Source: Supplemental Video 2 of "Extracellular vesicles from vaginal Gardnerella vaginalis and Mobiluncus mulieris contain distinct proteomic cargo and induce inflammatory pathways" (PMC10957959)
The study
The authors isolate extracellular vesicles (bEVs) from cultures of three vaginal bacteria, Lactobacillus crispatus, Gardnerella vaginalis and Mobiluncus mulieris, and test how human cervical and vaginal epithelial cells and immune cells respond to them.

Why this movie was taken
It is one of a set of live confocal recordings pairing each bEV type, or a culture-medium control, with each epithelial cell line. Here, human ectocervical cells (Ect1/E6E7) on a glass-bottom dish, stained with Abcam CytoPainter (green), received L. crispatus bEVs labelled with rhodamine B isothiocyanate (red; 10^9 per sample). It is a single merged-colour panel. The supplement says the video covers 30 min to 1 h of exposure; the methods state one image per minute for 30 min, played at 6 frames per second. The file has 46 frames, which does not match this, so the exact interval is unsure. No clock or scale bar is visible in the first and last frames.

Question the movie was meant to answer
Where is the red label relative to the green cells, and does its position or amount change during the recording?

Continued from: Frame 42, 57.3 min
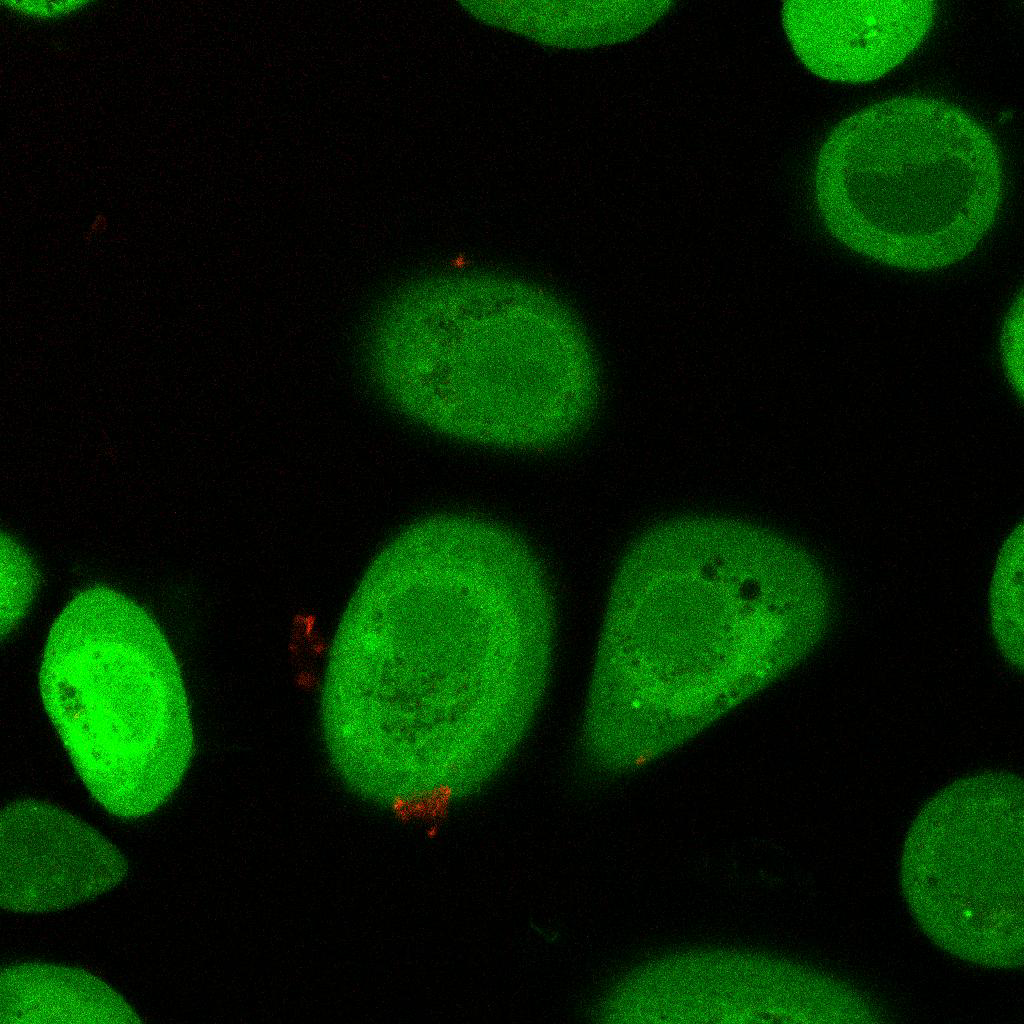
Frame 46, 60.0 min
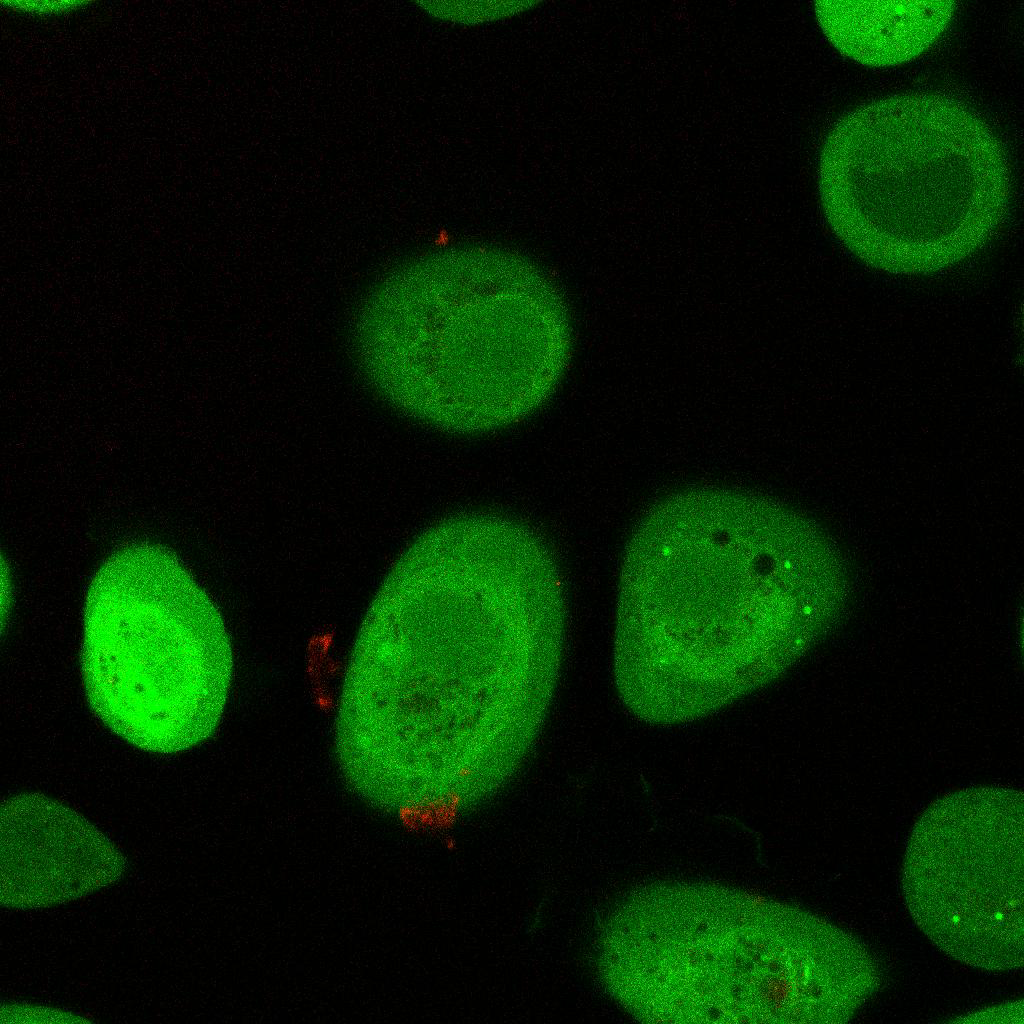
The two-vacuole cell completes a step of its crawl: it holds its tail until about 58.7 min, begins to draw it in at 59.3 min and has pulled most of it in by 60.0 min as the body moves upward, probably because the last rear adhesions release under actomyosin tension. The tail's rhodamine spot fades just as retraction begins, so detachment, loss of focus and being drawn in cannot be separated.

The bottom cell brings the largest candidate for internal vesicles. As its perinuclear region crawls into the field, a diffuse rhodamine patch comes with it, visible from 58.7 min, in a dye-poor area among the vacuoles. Endolysosomal accumulation is plausible; the label may have been there long before, and one optical section cannot exclude a cluster above or below. Thin, curving CytoPainter strands flicker ahead of this advancing cell, probably ruffles on its lamella. The bright lower-left cell keeps its small internal spot.

The largest cell keeps both marginal patches, and from 58.0 min a new small spot persists just inside its margin near the lower patch, appearing without a visible path. The central cell's spot advances with it at a similar gap, supporting tethering. A long strand between cells, bright at 58.0 min, is only a faint trace by the next frame, probably suspended. Overall, most visible label remains peripheral, with no entry observed.

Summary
Ectocervical cells crawl by extending, releasing adhesions and retracting, and the *L. crispatus* vesicle clusters they meet mostly stay at or just beyond their edges, while a few small spots sit inside. From 30 to 38 min, cells shift in different directions while rhodamine sits in a few marginal patches. Between about 43 and 50 min, several cells round up. The two-vacuole cell goes from a triangle to a near-disc, then re-elongates from 52 min and pulls in its tail between 58.7 and 60 min. This reversibility fits cycles of actin-driven protrusion and actomyosin contraction, not death. The largest cell's side patch slides and swings outward at first; from about 45 min the cell tows it nearly one cell diameter across a small gap, probably by a lamella or fibre outside the section, and its other patch rides on the margin. Clusters elsewhere drift past. A spot among the largest cell's perinuclear vacuoles is faint from about 31 min, distinct from 34.7 min and visible, with brief dimming, to 48.7 min. Other internal spots persist in the lowest-left cell (about 44–54 min) and the bright lower-left cell (from 54.7 min), and a larger patch lies in the bottom cell when it enters view at 58.7 min. Cells keep CytoPainter, suggesting intact membranes, although it dims by about a quarter in the largest and central cells, perhaps by bleaching. Times are approximate because the frame interval is uncertain.

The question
The movie answers this partly. Position is clear for the visible clusters: most rhodamine lies at or just outside cell margins at 30.0, 38.0, 46.0, 53.3 and 60.0 min, and the largest cell's two patches persist while moving with it. Individual clusters change: the central cell's spot is overtaken by the margin by 36.7 min, and label reappears inside that margin at 43.3 min and outside it by 47.3 min. The area of cell-associated label shows no steady rise, and diffuse rhodamine-channel signal within the largest and central cells changes by less than 10%. Uptake is plausible for a small fraction. Internal spots persist for many frames, move with the vacuoles, and in the largest, lowest-left and bottom cells lie where CytoPainter is weak. Yet no entry was seen, the bottom cell's patch arrived with the cell, and the section has no depth information. The medium-control recording of the same cell line shows essentially no rhodamine clusters, so autofluorescence or leftover dye is unlikely if both were labelled and displayed alike. Single vesicles are unresolved.

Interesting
1. The largest cell tows large vesicle clusters without visibly taking them in, while its internal spot is small. Large clusters may exceed what endocytosis can handle, or be held on thin lamellae or shed matrix. I am fairly confident of the co-movement, but not of the tether. Z-stacks with a membrane dye, and sized, dispersed vesicles, would test this.

2. Faint CytoPainter veils and flickering strands lie ahead of the bright lower-left cell from about 47 min and of the bottom cell from about 57 min. Their place at the advancing side and their change between frames fit ruffling lamellae better than retraction fibres. Such edges could hold the clusters that seem to float beside cells, although no rhodamine is evident on these veils. My confidence is moderate. Membrane and actin labelling, imaged near the glass, would help.

3. The long-rounded cell keeps a large, dim, sharply bounded compartment throughout, filling about half of a rounder paler region, with blebs or fragments nearby at intervals. This may be a giant vacuole pressing on the nucleus, or a nucleus that excludes dye. It could reflect stress, but was already present at the start. I am sure it persists, not what it is. DNA, LAMP1 and annexin V staining, compared with the medium control, would distinguish these.

